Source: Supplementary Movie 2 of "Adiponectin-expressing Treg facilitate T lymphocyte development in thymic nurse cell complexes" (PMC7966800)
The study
The authors ask whether the hormone adiponectin is made in the thymus, by which cells, and what it does in thymic nurse cell (TNC) complexes, clusters in which large epithelial cells enclose developing lymphocytes (thymocytes). They use reporter mice, adiponectin knockout mice, cell transfer, flow cytometry and imaging.

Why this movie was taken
It shows live TNC complexes enriched from the thymus of Adn-Cre/ROSA mT/mG mice lacking adiponectin; Supplementary Movie 1 is the counterpart from reporter mice with adiponectin. Cells carry membrane tdTomato (red) unless Cre driven by the adiponectin promoter has switched them to EGFP (green; overlap with red may look yellow). DAPI, a DNA dye, was added to the medium; the authors read DAPI-positive cells as apoptotic. Single 3D spinning-disc confocal view at 37 °C, with an axis marker but no clock or scale bar. Stacks were taken every 15 min; the time per movie frame and total duration are not stated, and the rendering mode may change (maximum intensity or iso-surface).

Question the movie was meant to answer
Without adiponectin, how do the TNC complexes and the cells in and around them behave over time, and does DAPI staining change?

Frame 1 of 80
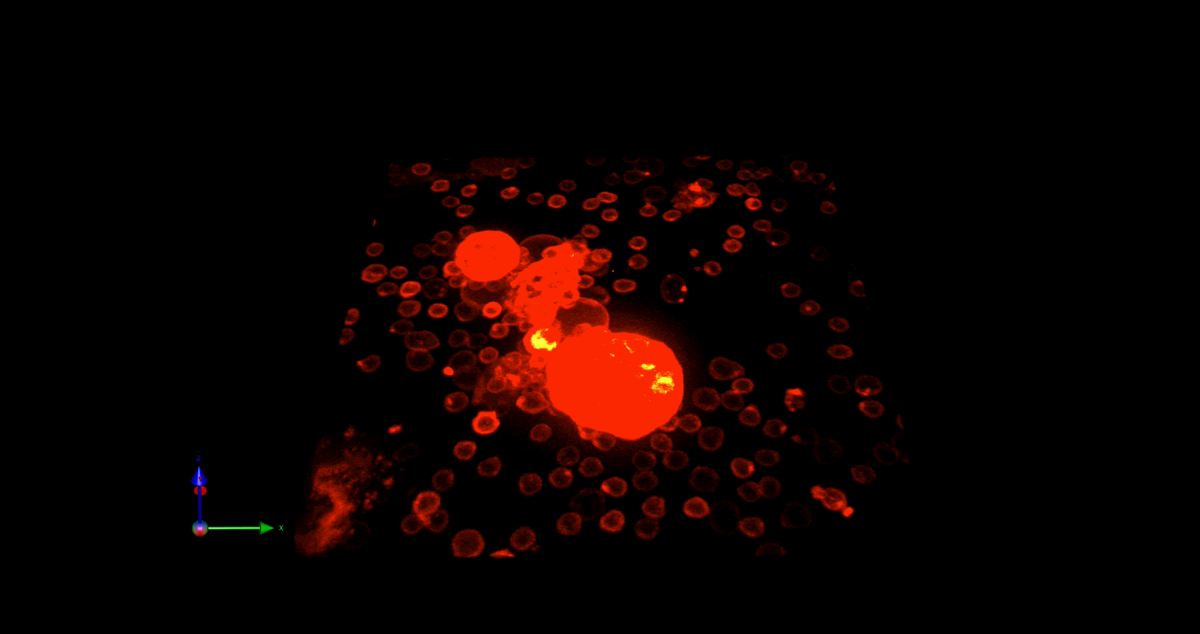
Thymic nurse cells (TNCs) are large cortical epithelial cells that enclose developing thymocytes, and other work links them to thymocyte selection, secondary T-cell-receptor rearrangement and clearance of dying cells. Here a cluster of these complexes has been taken out of a thymus lacking adiponectin and kept alive, to see whether the enclosed and surrounding lymphocytes behave or die differently without the hormone.

The largest complex is a compact, rounded mass many thymocyte diameters across, joined through a perforated, irregular region to a smaller rounded body. Small cells outlined by membrane tdTomato, probably thymocytes, press against its surface and lie scattered around it. EGFP marks a few patches on or in the large complex and a compact cell-sized body beside it, so some cells there have, now or in their past, activated the adiponectin promoter. The switch is permanent and reports promoter history, not hormone, which these animals cannot make. Whether these are lymphocytes or epithelium cannot be told yet, because saturated tdTomato hides the interior.

Thin-walled bubbles bulge between the bodies, possibly swollen membrane blebs or vacuoles from isolation stress. No DAPI staining is evident, so dye-permeable, dying cells are not detectable at the start, although bright tdTomato could mask weak staining.

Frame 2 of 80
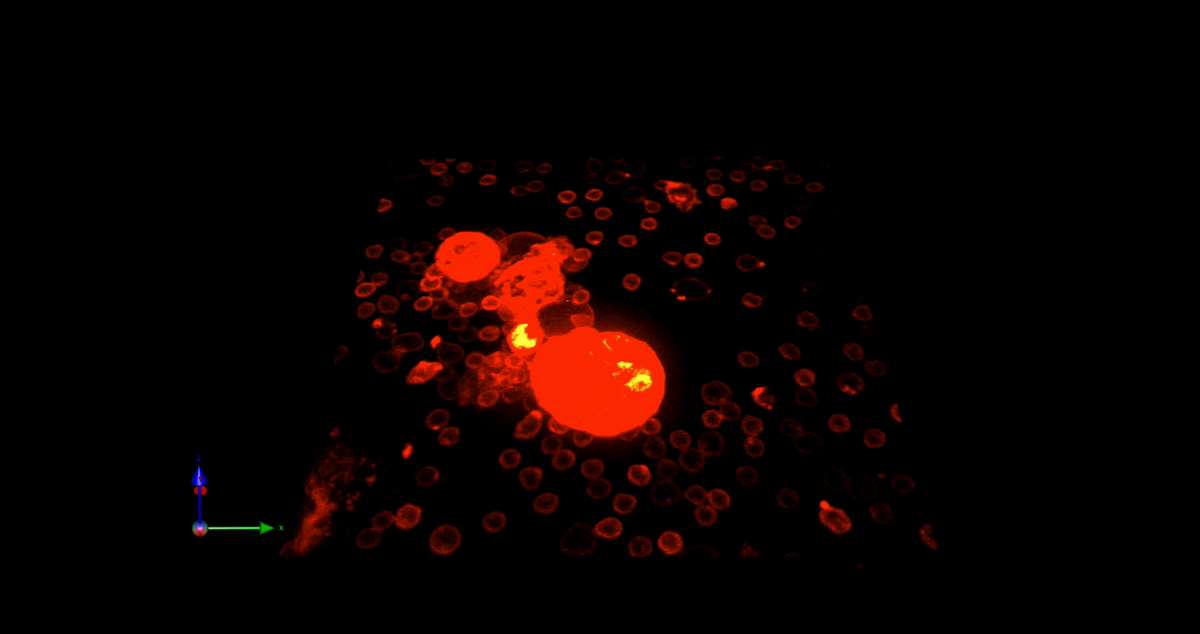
The complexes hold together while the free cells around them rearrange, so over this interval the epithelial bodies behave as stable, adherent structures amid more mobile cells. Much of the clustered material shifts as a unit, which is sample or stage drift, but loose tdTomato-outlined cells change their positions relative to it and to one another. A few are elongated or carry tdTomato concentrated at one end, as crawling thymocytes often do, although drifting cells in the medium would also be displaced.

The EGFP-marked membrane stays with the same bodies. The compact neighbour now looks rounder and its EGFP area fuller, while the main patch in the large complex encloses a dark centre, consistent with a cell's membrane or a folded surface. The smaller rounded body shows more pits, probably surface remodelling or a change in how it is turned. The thin-walled bubble keeps its size, so it is not swelling rapidly, and DAPI staining is still not detectable.

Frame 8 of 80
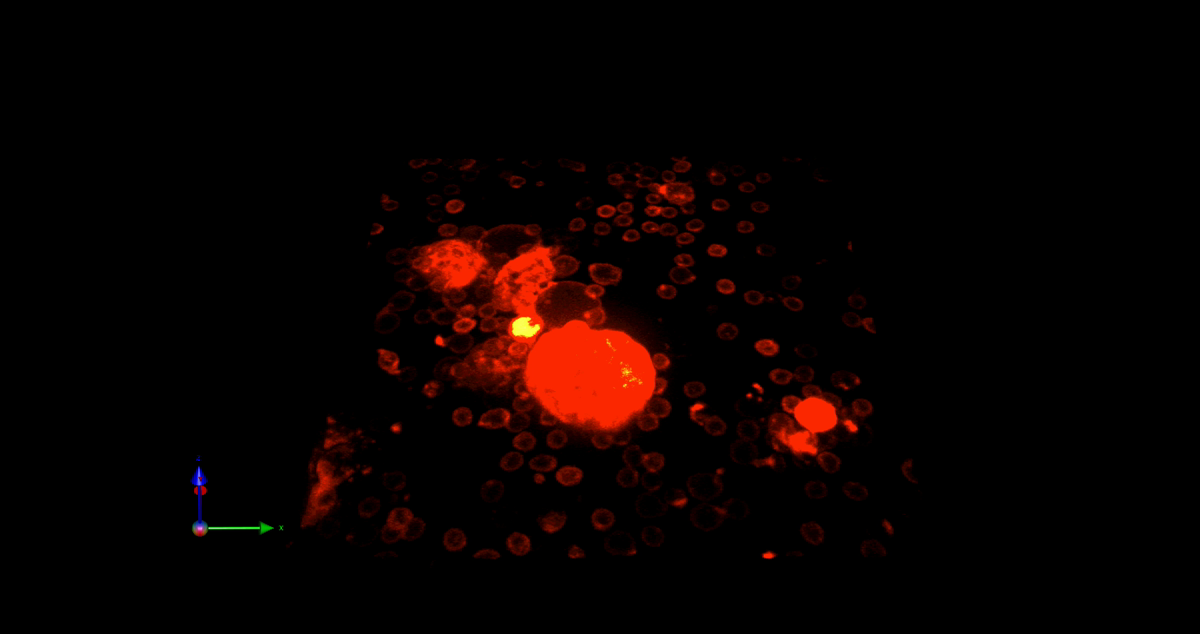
The complexes keep their grip on surrounding cells while some of their membranes swell and remodel. A second compact, tdTomato-bright body enters from the edge of the field and moves toward the large complex with its fringe of small cells still attached. That is probably passive drift or rolling of a loose complex, and it shows that these contacts survive movement.

The thin-walled bubbles beside the irregular region grow gradually over these steps, so they are slowly swelling, probably as fluid-filled blebs or vacuoles. Among the free cells, a large, faint membrane ring carries tdTomato beads that sit around it at first and then gather on one side, while the rest of the ring fades until it is barely traceable. Membrane proteins clustering on a ghost-like cell or vesicle would do this; it may be breaking up, but no collapse is seen.

Late in the interval, the smaller rounded body becomes granular and pitted, while EGFP in the large complex breaks into specks. Surface reorganisation could explain both, but their simultaneity also fits a shift in imaging depth. The compact EGFP-marked neighbour stays bright. DAPI appears only as a fleeting speck, so these changes occur without detectable loss of membrane integrity.

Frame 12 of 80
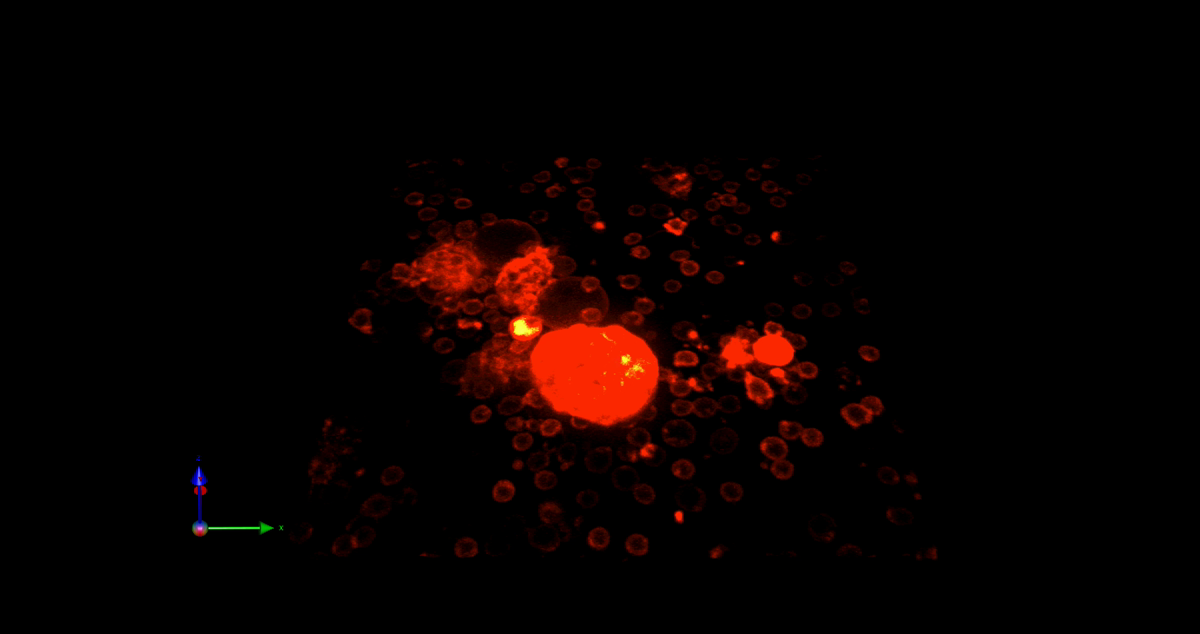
The second complex closes in on the large one while turning, so that its ragged tdTomato-bright portion, which had been below the smooth body, now faces the large complex. Small cells stay pressed to the smooth body throughout, which strengthens the case for real adhesion. Steady travel of the whole assembly suggests drift or rolling, though pulling by attached cells cannot be excluded.

A larger cell at its fringe changes shape from step to step: tapered against the ragged portion, then rounded, then drawn out to a point. It is actively remodelling its cortex, perhaps as a macrophage, dendritic cell or activated lymphocyte; no marker identifies it. Small membrane fragments lie between the complexes, possibly debris from broken cells.

The smaller rounded body grows fainter and more net-like, and the bubbles enlarge slightly. EGFP specks in the large complex fluctuate between frames, so their earlier "breaking up" was probably sampling depth rather than fragmentation. DAPI staining remains undetectable.

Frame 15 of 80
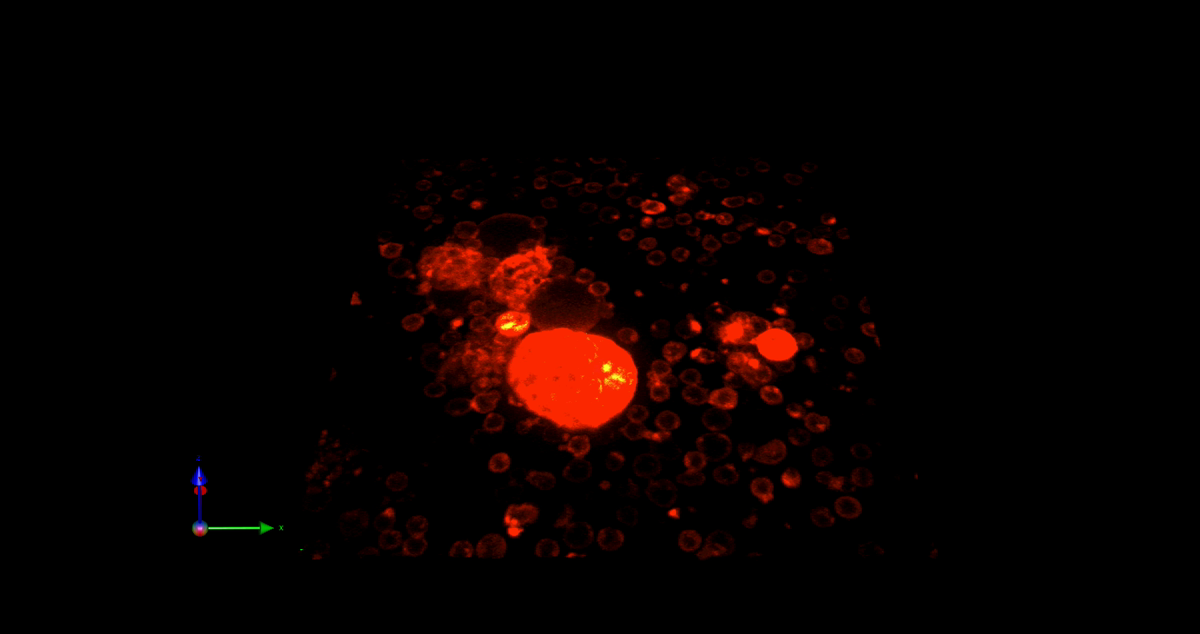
The large complex shifts as a body toward the EGFP-marked neighbour and irregular region, while a compact tdTomato-bright fragment below it barely moves, so this is more than stage drift. Its EGFP patch stays in nearly the same place within it, which suggests sliding or settling with little rotation; pulling by its attachments is possible but unproven.

The second complex stops approaching and the gap widens, so its earlier travel now looks more like passive movement than attraction. Its smooth body stays intact, but the ragged portion becomes dimmer and more divided as neighbouring cells rearrange, suggesting a looser cell cluster. Free thymocyte-like cells collect in the gap, some with tdTomato concentrated at one side, consistent with polarised, motile lymphocytes.

The large complex loses a notch on its upper edge and gains shallow pits below, probably through cortical remodelling, although sampling depth could contribute. EGFP in the compact neighbour separates into bands, perhaps revealing folded membranes or closely packed cells. DAPI staining remains undetectable, giving no sign that these changes involve cell death.

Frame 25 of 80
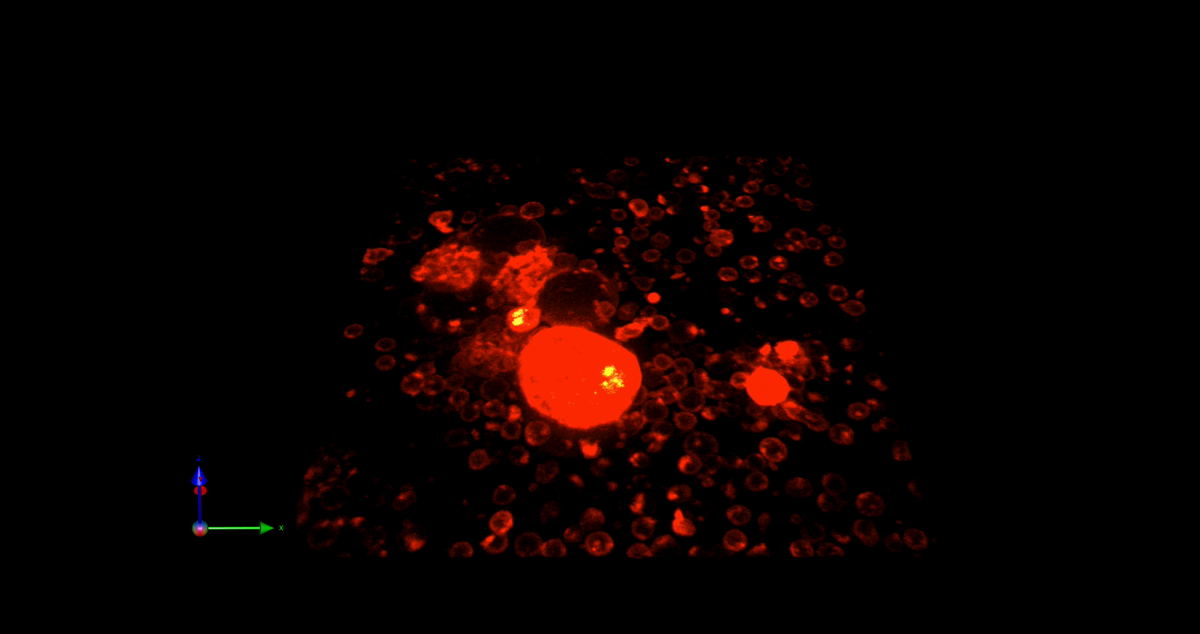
Free lymphocyte-sized cells become more crowded around the large complex, especially on the side facing the second complex and below it. At the start, a file of bright cells spans almost the whole gap between the two complexes, then breaks into separate cells within two or three steps, so the link is a brief chain of contacts and not a stable bridge. Cells may be settling from suspension, crawling in or leaving complexes; no release is visible. More of these cells now carry tdTomato concentrated at one side, which fits motile polarisation, though gathered internal membrane would look similar.

Some cells are clearly remodelling: an irregular cell below the large complex stretches, bends and shortens, and later another elongated cell settles at the junction between the complex and the bubble. Their size and shape changes suggest activated lymphocytes or phagocytes, but nothing identifies them.

The second complex turns again, its ragged cluster swinging above the smooth body and briefly pressing against it as a looped, bright mass. The smooth body persists, so the parts remain loosely attached.

Pits in the large complex come and go, so I no longer read them as cortical remodelling. Its EGFP patch persists, the bubbles hardly grow, and DAPI remains undetectable.

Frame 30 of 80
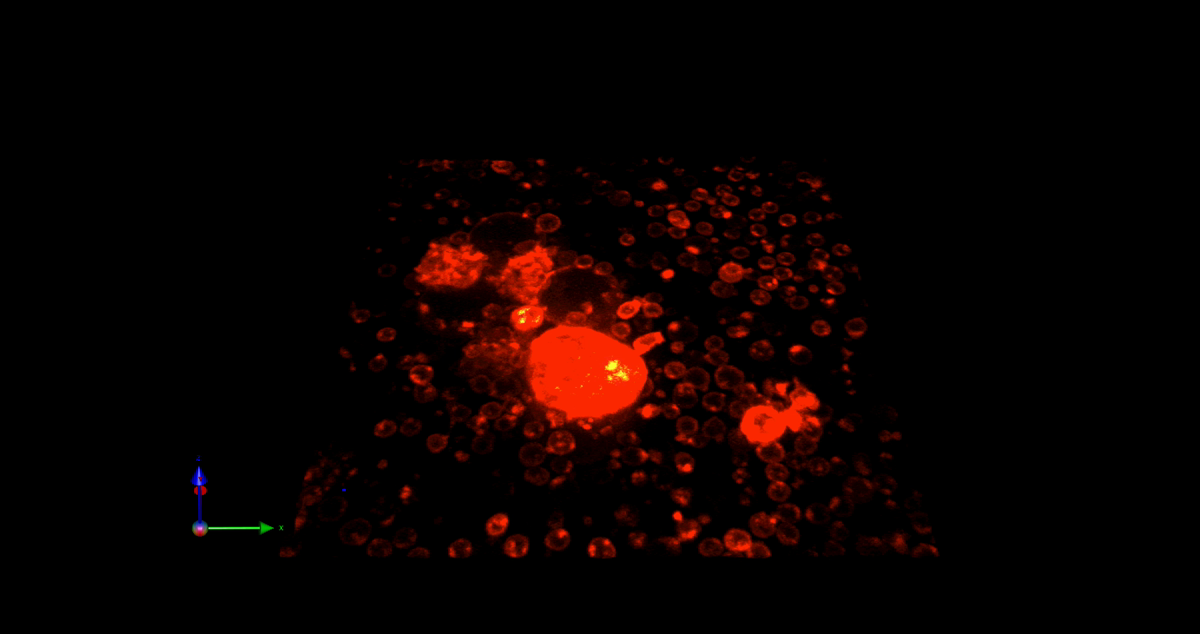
The large complex begins to contract while a bright, deformable cell appears at its shoulder, the first candidate for a cell leaving it. Over this interval the outlined area of the complex falls by roughly 15%, with a still-sharp edge and a flatter shape, so it is probably losing material or compacting; rotation to a narrower aspect or a change in depth could contribute.

The bright cell shows first as a bump continuous with the tdTomato-bright edge, then as an elongated cell angled outward with one end still in contact. Emergence is possible, but a cell crawling over the surface from another depth would look the same, and saturated tdTomato hides where it came from. It carries no visible EGFP. Nearby, the elongated cell beside the bubble stretches again, then rounds up, confirming active shape change.

The second complex keeps turning: its ragged cluster swings beside the smooth body and stays joined. A dark gap opens in the smooth body, nearly closes for one step and reopens wider, so it is probably an internal space or fold brought in and out of view by turning. Lymphocyte-sized cells gather beneath it.

The large complex keeps its EGFP patch. DAPI appears only as isolated, fleeting specks far smaller than cells, which is not evidence of death.

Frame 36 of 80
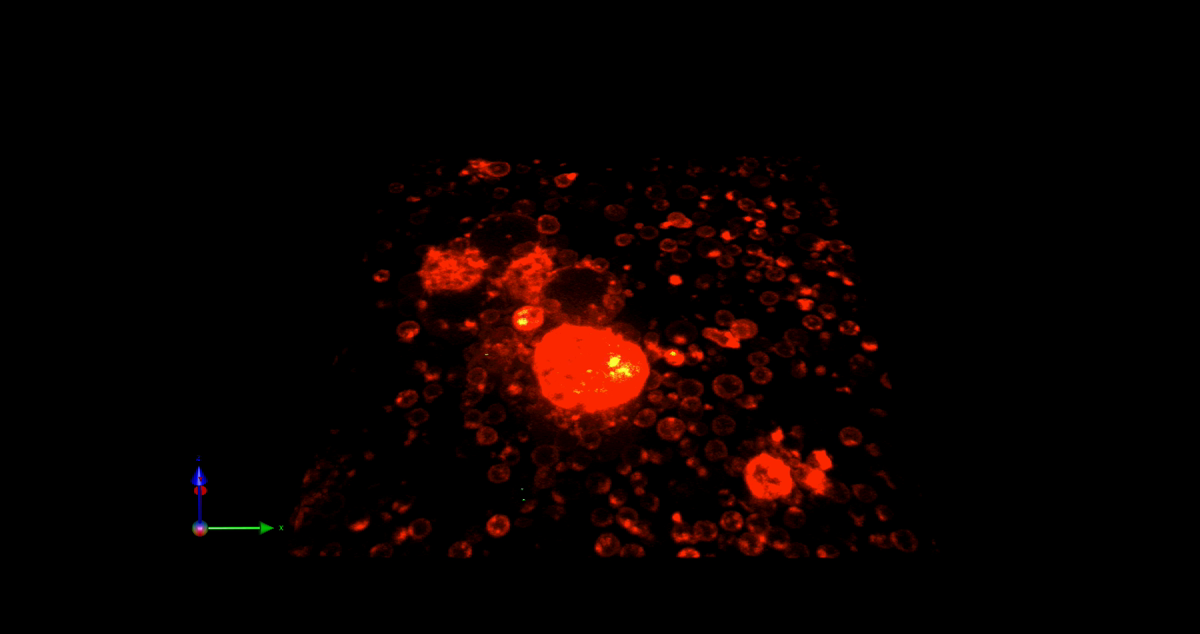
Two bright, deformable cells are seen in turn at the large complex's shoulder and then clear of it, but only the first still looks as if it might have come from within. That candidate tapers against the edge, then a similar cell lies free, probably the same one; it rounds, becomes triangular, and finally stretches against a larger rounded cell. The second tapered cell touches the same shoulder just when a similar bright cell vanishes from the nearby junction with the bubble, so it probably crawled there over the surface. It then merges with the complex's outline and reappears just outside as a compact cell carrying a small EGFP spot. The spot is confined and does not outline the membrane, so a phagocyte-like cell that has picked up EGFP-marked membrane is plausible, as is a promoter-history cell.

The second complex retreats. Its ragged cluster separates by a visible gap yet stays nearby, so their bond is loose. The smooth body's dark gap closes, then reopens as several hollows inside a bright rim, which fits turning or sampling depth and exposes a divided interior.

The large complex contracts a little further but keeps its EGFP patch, and no cell shows sustained DAPI staining.

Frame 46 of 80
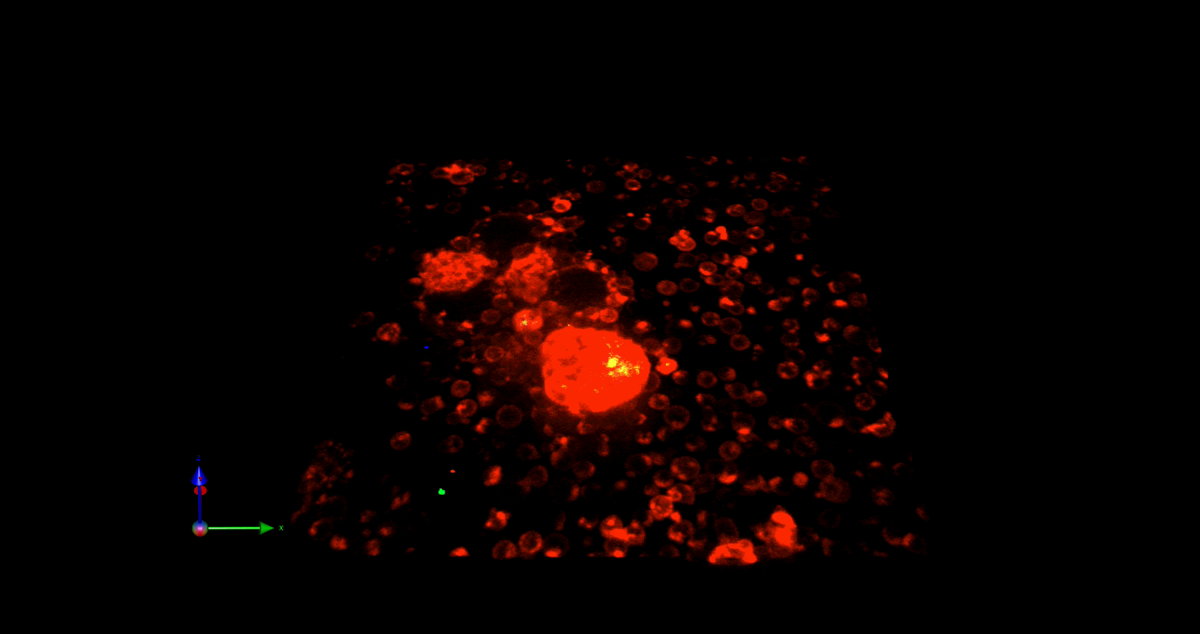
The bright cell carrying the EGFP spot stays within about a cell diameter of the large complex's shoulder, changes from rounded to angular, and ends close against it. Repeated or lingering contact fits a surface-associated phagocyte or adherent lymphocyte as well as an emerging one. The EGFP remains a spot that drops out for a few steps and returns, not a membrane outline.

The second complex drifts to the field edge, briefly returns and goes largely out of view, while its ragged cluster swings around the smooth body. Just before it is cut off by the edge, the smooth body shows a thick rim around several divided, cell-sized hollows, compatible with a small TNC complex holding cells, though folded membrane could look the same. Nearby, two round cells stay paired while turning, suggesting adhesion; no division is seen. A larger granular cell drifts away from the shoulder, keeping a small knob, probably a bleb or attached fragment.

The large complex flattens on the flank away from its EGFP and loses about another tenth of its outlined area, but keeps its EGFP patch. The compact neighbour's EGFP fluctuates and ends weaker, perhaps through turning or depth. DAPI appears only as isolated specks, so death remains undetected.

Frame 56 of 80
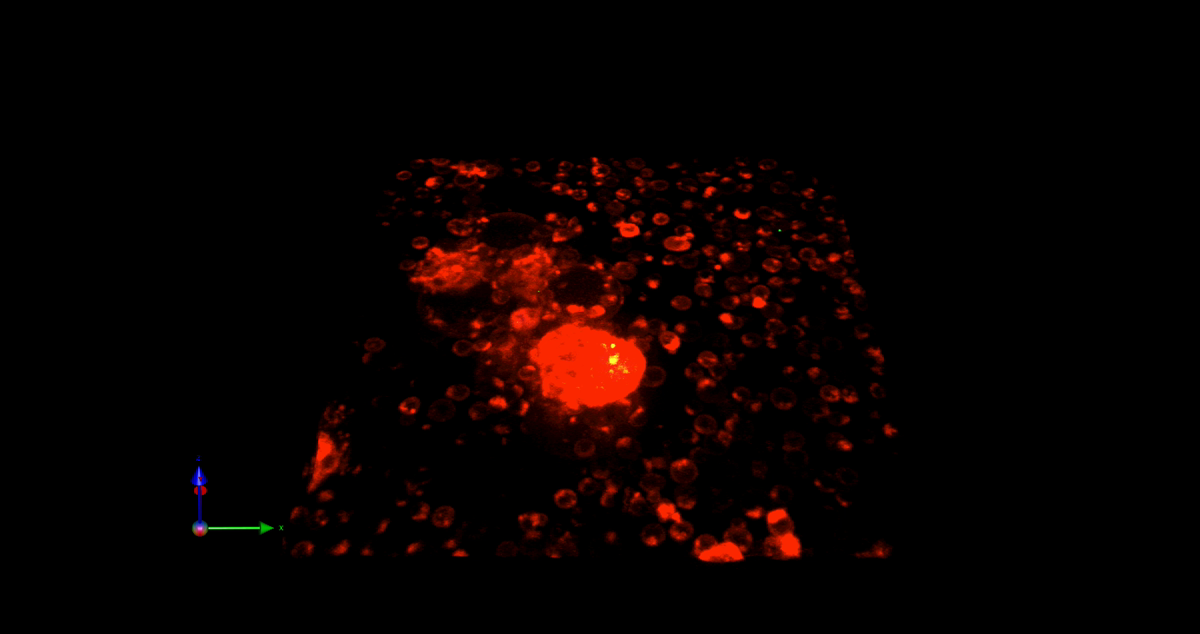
The lymphocyte-sized cells around the large complex thin out, reversing the earlier crowding: by the end the space below it and toward the field's far side holds noticeably fewer cells, although the field as a whole does not. They have probably crawled away or been carried out of the imaged volume; nothing suggests they died there, since DAPI remains limited to fleeting specks.

The bright cell at the complex's shoulder stays in contact, then spreads irregularly against it. A compact bright cell then stands clear, with a small fragment left near the surface, and finally a cell of similar brightness sits close by. If this is one cell, it adheres and lets go repeatedly. Its EGFP spot lasts for the first few steps and is then no longer visible, which favours a small cargo or superficial fragment over EGFP-labelled plasma membrane.

Farther below, a tapered cell with a tdTomato-bright tip swings through several orientations while one end stays at a cluster, suggesting a tethered, motile cell.

The compact neighbour's EGFP vanishes, returns for three steps and is not visible at the end. A signal that comes back cannot have been lost from the cell, so turning or depth is the better explanation, and the same may apply to the large complex's somewhat reduced patch.

